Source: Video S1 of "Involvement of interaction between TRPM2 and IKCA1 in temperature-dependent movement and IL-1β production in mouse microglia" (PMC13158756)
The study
The authors study two ion channels in HEK293T cells and in primary microglia cultured from newborn mouse brains: TRPM2, a temperature-sensitive, calcium-permeable channel, and IKCA1, a calcium-activated potassium channel. They use patch clamp, cell volume recording, time-lapse imaging and cytokine assays.

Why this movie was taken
It is the time-lapse imaging of wild-type (WT) and TRPM2-knockout (TRPM2KO) microglia at 37 °C or 40 °C, with or without TRAM-34, an IKCA1 blocker (10 µM). Cells sit on glass-bottom dishes and are seen in transmitted light with a 20x phase contrast objective, without a fluorescent marker. Images were taken every 1 min, with the in-focus plane chosen from a Z-stack; distances were measured over 2 h. The label at the top gives the condition: the file opens with WT 37°C and closes with TRPM2KO 40°C + TRAM34, so conditions seem to play one after another; their full order is not stated. Coloured dots and lines appear to be manual tracks of single cells, the colours only separating cells. No clock is printed. Scale bar 50 µm (unit partly lost in the legend).

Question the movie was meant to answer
How do the microglia move in each condition, and does movement depend on temperature, TRPM2 or TRAM-34?

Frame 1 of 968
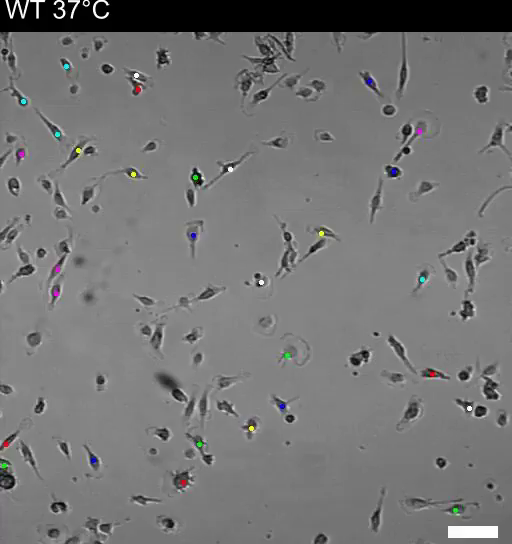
These are wild-type microglia, the brain's resident macrophages, crawling on glass at 37 °C without their usual neurons and astrocytes. A microglial cell moves by pushing out an actin-rich lamella, gripping the substrate, and pulling its rear forward with myosin. Calcium helps coordinate these steps. TRPM2 opens with ADP-ribose and calcium, more readily when warm, and lets calcium in. That calcium could open IKCA1, and the potassium leaving through it would hyperpolarise the cell, sustaining the drive for calcium entry. If chloride and water follow, the cell also shrinks locally, which in other migrating cells is thought to help the rear retract. Fever-range heat, TRPM2 loss and TRAM-34 each test a link in this proposed chain; 968 frames would fit eight conditions of 121 frames, about 2 h each.

The population starts out mixed. Many cells are spindle-shaped, with one or two tapering processes, and a few spread a thin, fan-like lamella ahead of a narrow body, the shape of a cell already polarised to crawl. Others are compact and round, probably weakly attached, resting or dying. Tracked cells include several of these shapes and carry only starting dots, so shape suggests readiness to move, but speed and direction are still unknown.

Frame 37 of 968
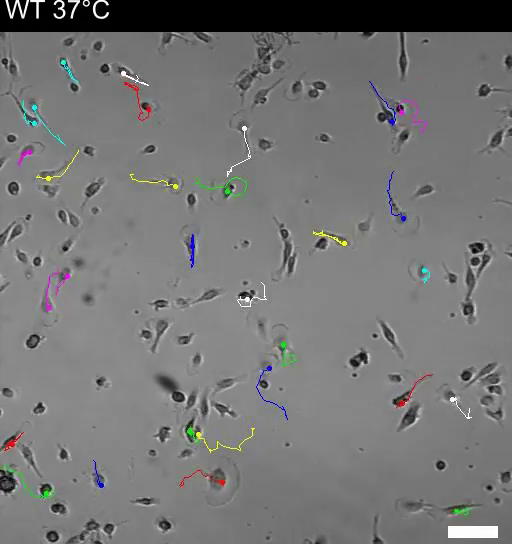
At 37 °C the wild-type microglia are already exploring without stimulation. Over about 36 min, several tracked cells moved some 40–55 µm, roughly 1–1.5 µm/min net if the bar is 50 µm. Their headings differ, so the population shows no shared gradient, and each cell probably sets its own front.

The spiky cell near the bottom shows how a cell polarises: it smooths and elongates, then spreads a wide, thin lamella and crawls in the direction of that spreading. Actin polymerisation probably pushes this sheet forward while myosin brings up the body. The dark, compact tracked cell left of centre lingered, then crawled off and looped round. My earlier suggestion that compact cells are resting or dying therefore fails for these two.

Persistence varies. One spindle cell shuttles along its own axis, as if front and rear swap, while a fan-shaped cell keeps its lamella yet gains little ground. Many untracked neighbours hardly move. This is the baseline; it does not reveal how much TRPM2 or IKCA1 contributes.

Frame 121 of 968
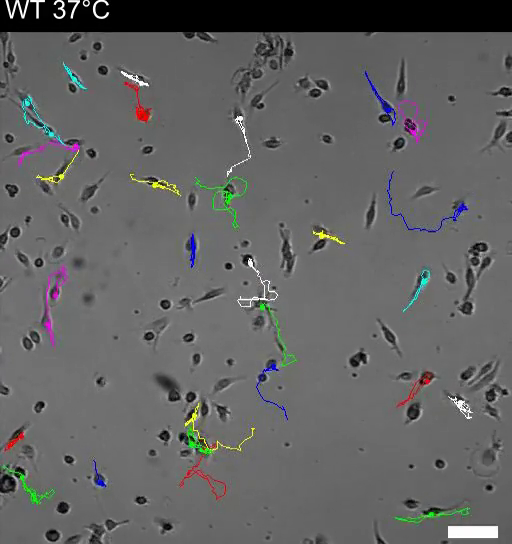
Wild-type microglia at 37 °C are now searching locally more than travelling. Over the next 84 min, many spindle cells retrace their own tracks, so their path length exceeds the new ground covered. Either end probably can become the front when the actin-rich lamella collapses and reforms opposite.

The broad-lamella cell near the bottom turns sharply, spreads a sheet away from a neighbouring cluster, then reverses, moves into the cluster and loses its wide sheet. Contact or a local cue could explain this, but so could chance. A left-hand cell stalls after its leading lamella narrows to a thin process. On the right, one cell crawls a long curve at roughly 1.5 µm/min, then hovers with a compact, ragged outline.

Two fan-shaped cells that had gained little ground later move off, so that state was a pause. Few tracks reach new ground in the last half hour, suggesting waning exploration. The cause is unclear, since neither calcium nor potassium flux is visible.

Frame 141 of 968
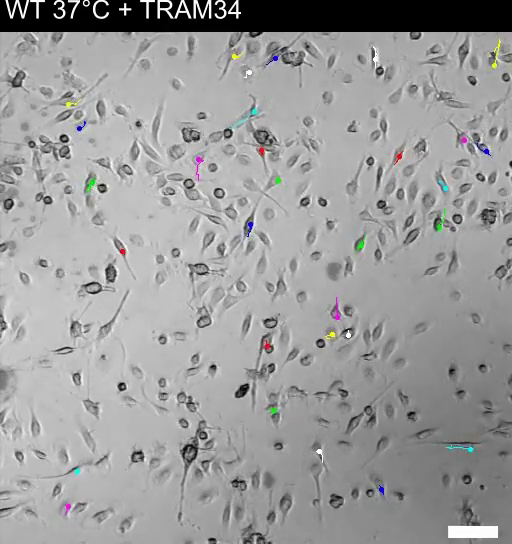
These are now different wild-type microglia at 37 °C with TRAM-34, so the change from the last note is a new culture, not the same cells responding to the drug. With IKCA1 blocked, the cells should lose one route for potassium exit, and with it some hyperpolarisation, calcium entry and local shrinkage. Even so, they still polarise and crawl: about 20 min in, an elongated cell at lower right has glided along its own axis, and a tracked cell near the upper centre has moved along its thin process, both roughly 20–30 µm. Both barely moved at first, then made most of their advance in a short burst.

Most other tracked cells, spindle or compact, have shifted little. The typical tracked cell has reached about 10 µm from its start, half of what untreated cells covered in their first 18 min, and even the quickest here only match or modestly exceed that untreated middle. Motility is clearly not abolished, probably because other channels and actomyosin still act. This field holds roughly twice as many cells, and neighbours could also restrict movement, so the slower start cannot yet be credited to the drug.

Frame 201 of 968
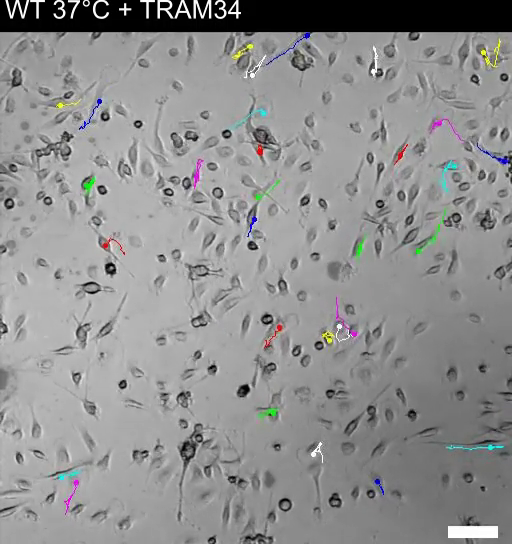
The microglia keep polarising and crawling under TRAM-34, but they advance in short runs separated by pauses. Over this hour several tracked cells that had been nearly still set off, so my earlier impression of mostly idle cells partly reflected pausing. One near the upper edge covers nearly 40 µm in two steps over about 35 min, then stops. A cell at upper right spreads a wide lamella, runs about 35 µm, turns sharply and then hovers.

Direction remains unstable: the elongated cell at lower right continues for about 30 min, then backtracks, and others shuttle over their own paths or jitter in place. In a left-hand spindle cell, the body moves toward a neighbour while a long thin process trails behind. Slow rear retraction under IKCA1 block could produce this, since in migrating T cells the channel gathers at the rear and TRAM-34 halves speed (PMC3428288). One cell is weak evidence, because untreated spindles also carry such processes.

Half the tracked cells reach less than about 18 µm in this hour and the best only 32–38 µm, whereas half the untreated cells passed 33 µm in 36 min. That suggests slower travel, but crowding and tracking choices could also explain it.

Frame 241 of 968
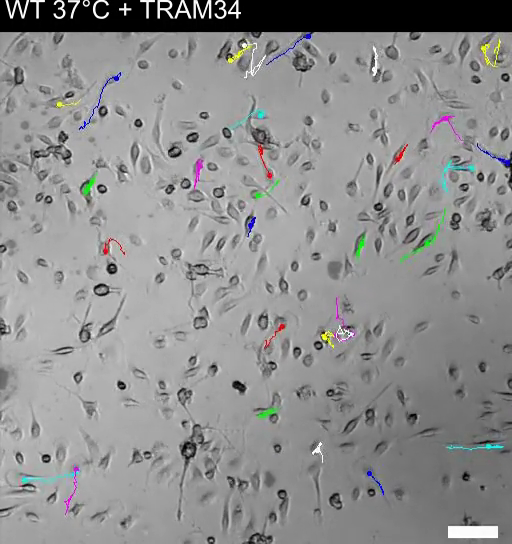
Under TRAM-34 the microglia still move in bursts, and a few of the fastest steps come now. A cell at the edge of the upper-central clump first stretches outward, then moves its body out by roughly 20 µm within about 7 min before stopping, so protrusion and actomyosin contraction can still be strongly coupled with IKCA1 blocked. A lower-left spindle slides nearly 40 µm along its axis, pausing for about 10 min midway, while an upper-left cell advances early and slows.

Exploration remains poor. A right-hand cell extends its path and then doubles back, and a central cell keeps looping within about one body length. Most other tracked cells jitter in place, perhaps because they cannot hold one stable front.

The long process trailing from the left-hand spindle fades from view while the body barely shifts. That probably means it retracted, which weakens my suggestion of impaired rear retraction. Over these 2 h the cells differ from untreated ones in both speed and reach: the best 10-min advance of a typical cell is about 17 µm rather than 26 µm. The gap lies mainly in the first hour, because untreated cells slowed to nearly this pace, so TRAM-34 may remove the early activity most. Crowding could do the same.

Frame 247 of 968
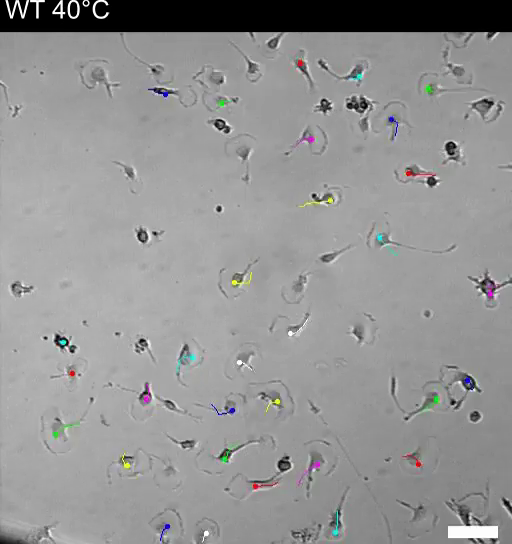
This is another culture of wild-type microglia, now at 40 °C without TRAM-34, and most tracked cells are already in the crawling state. Many hold one broad, curved lamella ahead of the body and a tapered process behind, a stable front-rear axis that was less common in the 37 °C fields. They carry this shape from the first image, so it formed before recording began.

Within about 4 min, the bodies move into their lamellae, typically by 17 µm and at most by about 30 µm. That is roughly twice what untreated cells at 37 °C covered in their first 4 min. Headings still differ, and compact or spiky cells barely travel.

Three degrees would probably speed actin and myosin only modestly, so a larger gain could involve warmth-sensitised channels admitting calcium. TRPM2 is one candidate; earlier work on cultured microglia also found faster movement at 40 °C, but traced that step mainly to TRPV4 (PMC8092382). This movie does not show calcium, and these sparser cells also have more free space. Sustained speed must still be shown.

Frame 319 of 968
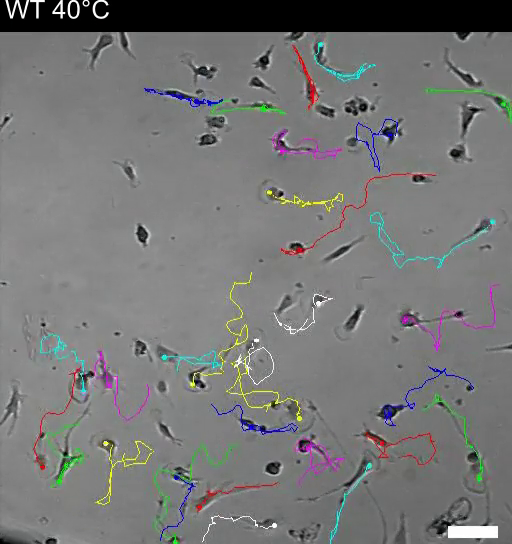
The warmed wild-type microglia sustain fast crawling and slow only gradually. The tracked cells average about 3 µm/min over the first 20 min and still about 2 µm/min at the end of this interval, where untreated cells at 37 °C had already dropped to little over 1. The cell right of centre holds nearly 3 µm/min for most of an hour and nets roughly 165 µm before stalling.

Fast travel goes with a broad lamella. As the interval proceeds, some fans narrow into spindles, and those cells mostly shuttle or jitter. At lower left, a cell crawls down behind its lamella, becomes a spindle, rebuilds a lamella at the opposite end and retraces its path. This supports my front–rear swap idea, and such turns keep net distance below path length.

Others start late. A compact left-hand cell jitters for over half an hour, spreads a lamella, then moves off, and a right-hand cell makes a late run.

Heat probably speeds actin turnover, and calcium entry through TRPM2 or other warmth-sensitive channels may add to it. The slowing need not reflect channel desensitisation or heat stress, because cells at 37 °C slowed over the same time, as if handling effects wear off. Only the knockout cells can test TRPM2's part.

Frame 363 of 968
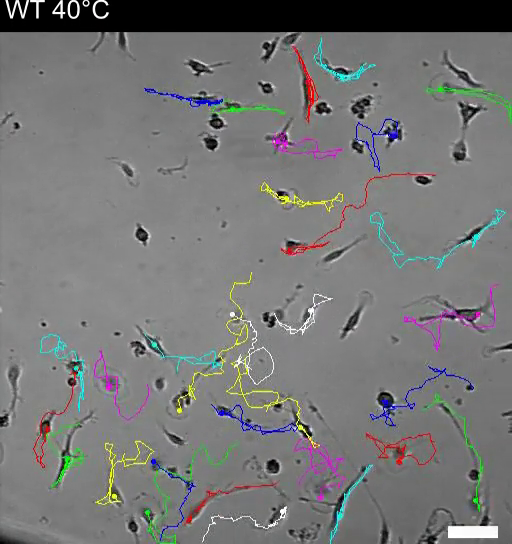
As their two hours at 40 °C close, wild-type microglia are still motile but mostly go back over old ground. They average about 1.5 µm/min over these 44 min, half their starting pace but still well above the roughly 0.9 µm/min of the 37 °C cells at the same stage, so the heat-associated difference fades without disappearing. Several net about 50–70 µm. The upper-right cell and two at lower left retrace much of their earlier paths.

An untracked cell right of centre shows front–rear switching: its broad lamella narrows, partly reforms at the same end, then a new one spreads opposite while the body hardly moves. Actin assembly has probably shifted between poles without effective traction. Nearby, a cell moves tens of micrometres back along its long process, so spindles can still travel.

One right-hand cell loses its lamella within about 15–25 min and stays round; weakened adhesion, heat stress or mitotic entry could explain this, but no division is seen. Whether TRPM2 or IKCA1 supports the faster crawling remains untested.

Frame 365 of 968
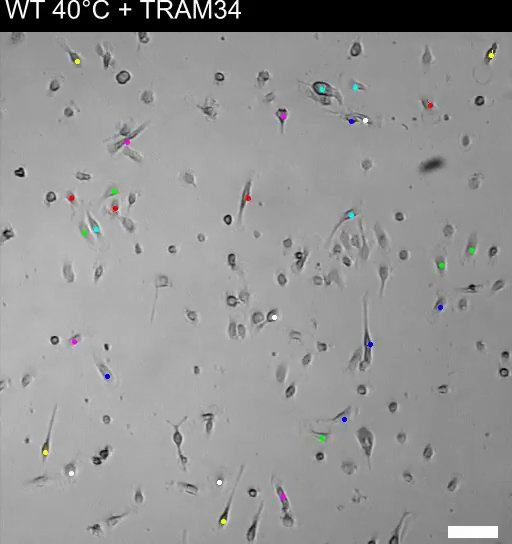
These are new wild-type microglia, warmed to 40 °C with IKCA1 blocked by TRAM-34, so the sudden difference is a change of culture and not a response within the previous cells. If warmth opens TRPM2, calcium can still enter, but it should no longer open IKCA1, so potassium exit, hyperpolarisation and the extra pull on calcium should all weaken. This condition therefore asks whether the early heat burst depends on that step.

The cells start out less ready to crawl than the untreated cells at 40 °C. Many are small and compact, others are spindles with one tapering process, and few spread a broad lamella. Blocked IKCA1 could hold back lamella formation, though a difference in preparation could too. Crowding is a weaker explanation here: the field is denser than the untreated 40 °C one, but holds only about as many cells as the untreated 37 °C culture and half as many as the TRAM-34 culture at 37 °C.

Tracked cells show almost no displacement yet, whereas the untreated warmed cells had already begun to run. One or two minutes cannot show whether the burst is lost.

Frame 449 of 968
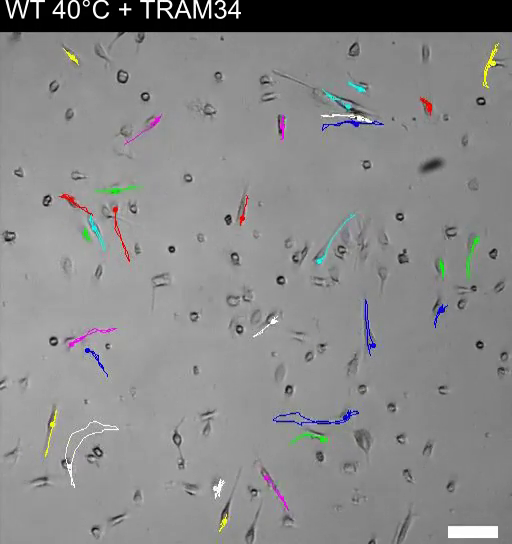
With IKCA1 blocked at 40 °C, the microglia still crawl fast, but their runs start late and often cancel out. Tracked cells typically reach only about 12 µm in the first 18 min, against nearly 40 µm for the untreated warmed cells, so no population-wide heat burst appears. Then individuals set off: the compact lower-left cell, which I had read as unready, arcs away at about 3–4 µm/min and returns almost to its start. A cell below centre runs about 70 µm out and comes back in roughly 15–20 min, matching the faster untreated cells. Heat can therefore still drive rapid actomyosin crawling without IKCA1, and the mean pace, about 1.4 µm/min, exceeds that under TRAM-34 at 37 °C.

Two left-hand cells also go out and return, as if front and rear exchange, while another spindle waits about 40 min before sliding some 40 µm along its process. Broad, stable lamellae remain scarce. IKCA1 may help start or hold one front, perhaps by sustaining calcium entry, although untreated cells also shuttled. Crowding alone is an unlikely cause, since untreated cells at 37 °C were about as crowded and reached further. One near the centre holds its heading for over 50 µm, so persistence is not abolished.

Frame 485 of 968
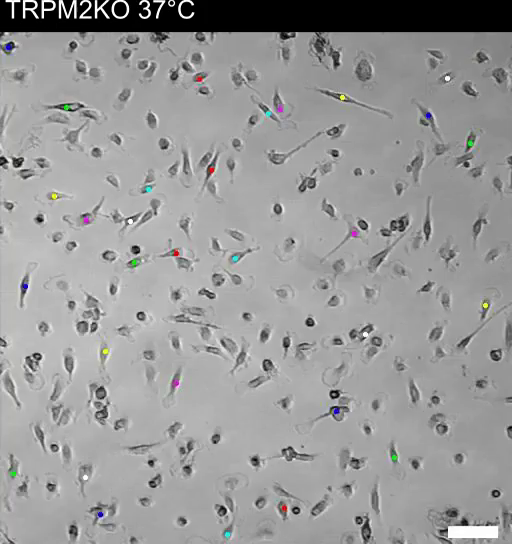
These are new TRPM2-knockout microglia at 37 °C without TRAM-34. IKCA1 should still be available, but calcium entry through TRPM2 is gone, so this condition asks how much baseline crawling needs that entry. The knockout cells already polarise: many are spindles, and several spread a thin lamella ahead of or around the body. TRPM2 is therefore not required for these shapes, though long-term loss could have been compensated. The lamellae also form in a dense field, so crowding alone probably does not explain their scarcity under TRAM-34. Tracks hold only starting dots, so motility is still unknown.

Just before, the warmed wild-type cells under TRAM-34 ended their two hours mostly shuttling. The cell below centre crept about 25 µm back along its path in 12 min, then returned within about 6 min, near 4 µm/min. IKCA1 block therefore spares rapid contraction late on; few cells held one front long enough to reach new ground.

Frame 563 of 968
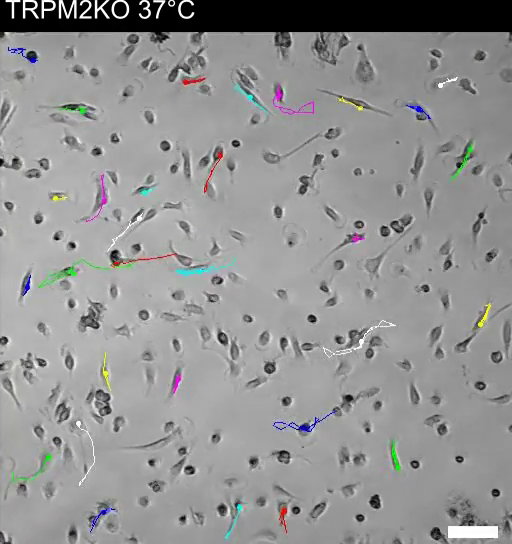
TRPM2-knockout microglia crawl at 37 °C, but less far than wild-type cells: the typical tracked cell reaches about 25 µm from its start in 78 min, against about 40 µm. TRPM2 is thus not essential for motility but may support it, as earlier work on knockout microglia also found (PMC8092382). This denser field or long-term compensation could contribute. The lower-central cell begins with a lamella at the tip of a long process. Its body pulls away from a cluster into that lamella, nearly 40 µm in 13 min, then loops and shuttles as front and rear probably swap. A cell left of centre runs about 50 µm in the same time, near 4 µm/min, then moves back and forth. Individual cells can therefore start fast without heat or TRPM2.

Others begin later. One left-hand cell travels about 60 µm and stops compact, another goes roughly 100 µm and partly returns, and a lower-left cell curves away after a pause. Many spindles still jitter.

This field is crowded yet permits some long runs, which weakens crowding as the full explanation for the short runs under TRAM-34 at 37 °C. Whether heat accelerates knockout cells remains untested.

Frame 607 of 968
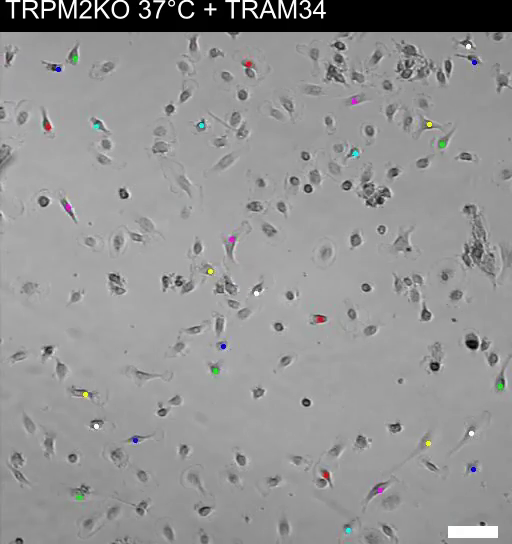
These are now different TRPM2-knockout microglia, at 37 °C with IKCA1 blocked as well. If TRAM-34 slows them, IKCA1 must be working with calcium from a source other than TRPM2, perhaps store-operated entry; if not, TRPM2 may be its main partner in motility. Many cells spread thin lamellae, some as a fan on one side and others as a skirt around the body. Lamellae can therefore form without either channel's activity, which weakens my suggestion that IKCA1 block makes them scarce. Only starting dots are shown, so motility is unknown.

Before this, the untreated knockout cells were mostly shuttling or pausing, as wild-type cells did late on. One right of centre slid nearly 50 µm along its process in about half an hour, so late travel does not need TRPM2. The left-hand cell I described as stopping compact was only pausing: it backtracked roughly 30 µm within about 7 min, elongated, and then stayed put.

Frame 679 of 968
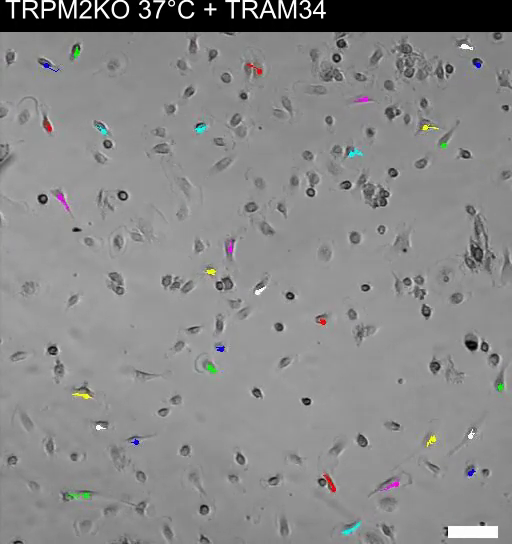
With IKCA1 blocked, the TRPM2-knockout microglia keep remodelling their edges but hardly travel. Over 72 min half the tracked cells stay within about 10 µm of where they began and none gets beyond 20 µm, whereas some knockout cells without TRAM-34 ran 50–100 µm in a dish at least as crowded. This suggests IKCA1 supports travel even without TRPM2, probably using calcium from another source, although an off-target drug effect or culture difference could also explain it.

Protrusion seems uncoupled from body advance. The central compact cell spreads a broad, curved lamella late on, first on one side, then the other, then back, yet its body shifts only a few micrometres. Beside an upper-left spindle a long, arched process becomes clear while the body stays put. Without IKCA1, these cells may fail to turn protrusion into traction or rear retraction.

Short runs do occur. A lower-central cell slides roughly 15 µm within 12 min, then shuttles; an upper-right cell goes out and back within about 20 µm; and an upper-central cell makes its small advance only near the end. Contraction therefore persists, but sustained direction is lacking.

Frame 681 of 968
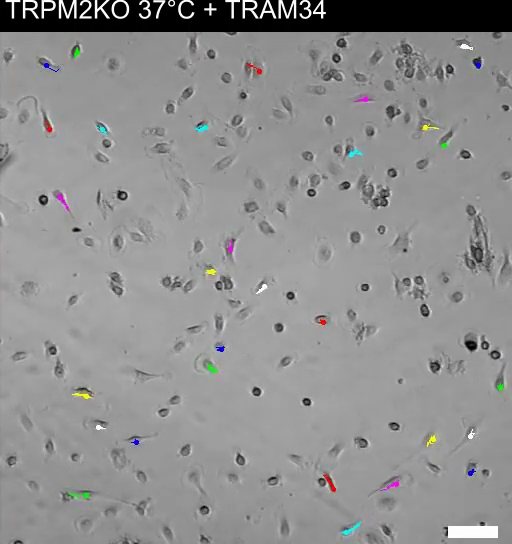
The TRPM2-knockout microglia under TRAM-34 remain in the same state over these two minutes: they hold or reshape their edges, but few bodies move. The central spindle keeps a thin process at its upper end, which was already there minutes earlier and drifts in and out of sharp view, while its body stays put. Actin probably supports such a protrusion, but a process without firm adhesion or rear contraction would not carry the cell forward. The compact cell to its left below keeps its curved lamella, and the upper-left spindle keeps its arched process, again without clear body advance.

One spindle just below and right of centre seems to move back by several micrometres, but its body hardly shifts; the marker mainly jumps from its rear toward its middle. Some short steps may therefore be tracking jitter rather than crawling. Two minutes are too short to test IKCA1's role further.

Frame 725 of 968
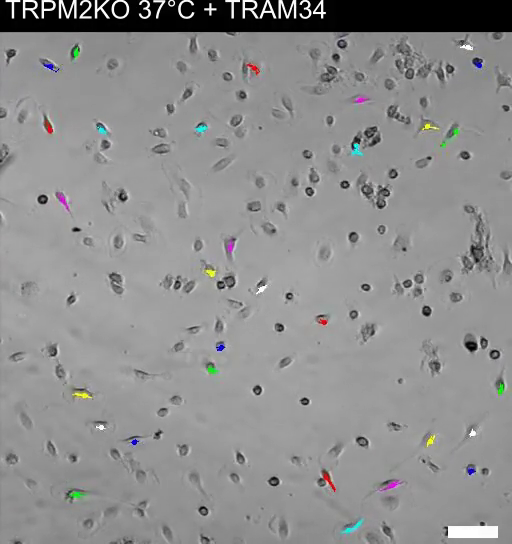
As their two hours end, these TRPM2-knockout microglia under TRAM-34 still rebuild their fronts but turn little of that activity into travel; half the tracked cells stay within about 5 µm over these 44 min. The central compact cell shows this best: its broad lamella shifts from one side of the body to the other within about 7 min, stays there for roughly 20 min, fades, briefly returns near the first side, then is lost, while the body stays put. A front held that long without advance points to weak traction or a firmly held rear, rather than to fronts that are merely too short-lived. The central spindle likewise still shows its thin upper process now and then without advancing.

Contraction still works in bursts. The upper-right spindle rests for about 15 min, slides roughly 15 µm within about 10 min, then stops. This fits fewer, shorter runs better than loss of the motor, though cells were also slowing late in untreated cultures.

A ragged clump appears abruptly beside a tracked cell at upper right and then stays; it probably drifted in and settled, so its arrival is not crawling.

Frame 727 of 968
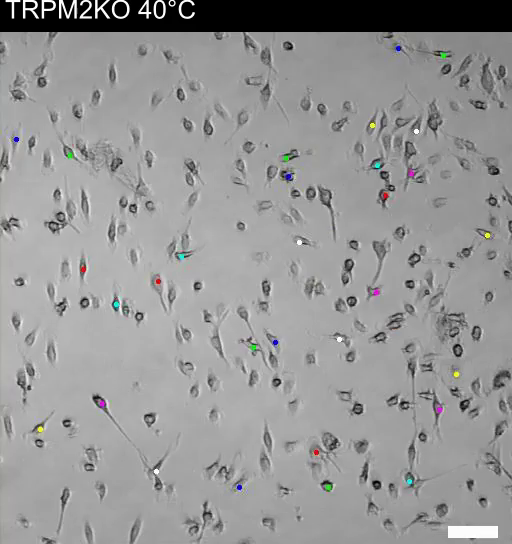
These are new TRPM2-knockout microglia, now at 40 °C with IKCA1 unblocked, so the abrupt change is a change of culture and not the previous cells recovering. Heat can still speed actin turnover, myosin and other warmth-sensitive channels, but it can no longer admit calcium through TRPM2. If the early burst of the warmed wild-type cells needed that entry, these cells should crawl about as they did at 37 °C; if they still speed up, other heat effects suffice.

The knockout cells start mostly as spindles or compact cells, and few hold the broad, curved lamella that many warmed wild-type cells carried from their first image. Several instead have long, thin processes, one about 80 µm, reaching a neighbour. These could be exploratory protrusions or tails that have not retracted. TRPM2 loss might favour this shape, but the dense field or preparation could too. Tracks hold only starting dots, so motility is unknown.

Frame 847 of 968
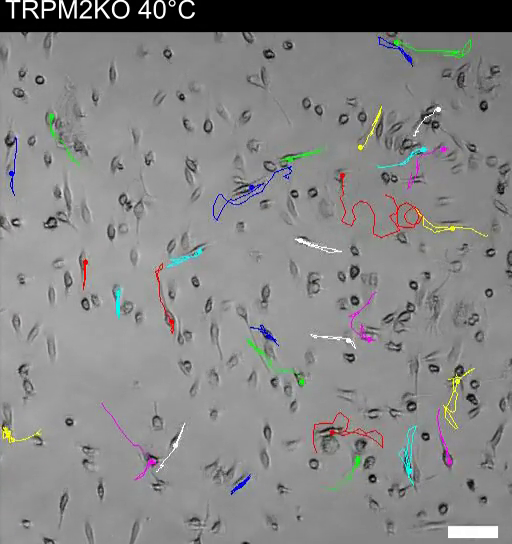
The warmed TRPM2-knockout microglia crawl actively for the full two hours and travel further than knockout cells did at 37 °C, so part of the heat response survives without TRPM2. Tracked paths average about 155 µm against 115 µm, and typical reach is 47 µm against 33 µm, in similarly crowded dishes. Heat's direct effects on actomyosin or another warm-sensitive channel could supply this; earlier work also found that knockout cells still respond to 40 °C and pointed to TRPV4 (PMC8092382). The shared early burst of warmed wild-type cells is absent, however, and pace peaks only near 40–60 min. TRPM2 may help warm cells start together, though this denser field could contribute, and broad lamellae stay scarce.

A compact central cell jitters for about 40 min, runs nearly 60 µm in 20 min, then turns back. The roughly 80 µm process proves to be a leading one: the lower-left body slides along it in about 40 min and stalls at the neighbour's former position, while the neighbour moves away along its own process. One upper-right cell circles repeatedly, then winds away, a stable front that steers poorly.

Travel clearly exceeds that of the 37 °C knockouts under TRAM-34, consistent with IKCA1 supporting movement without TRPM2.

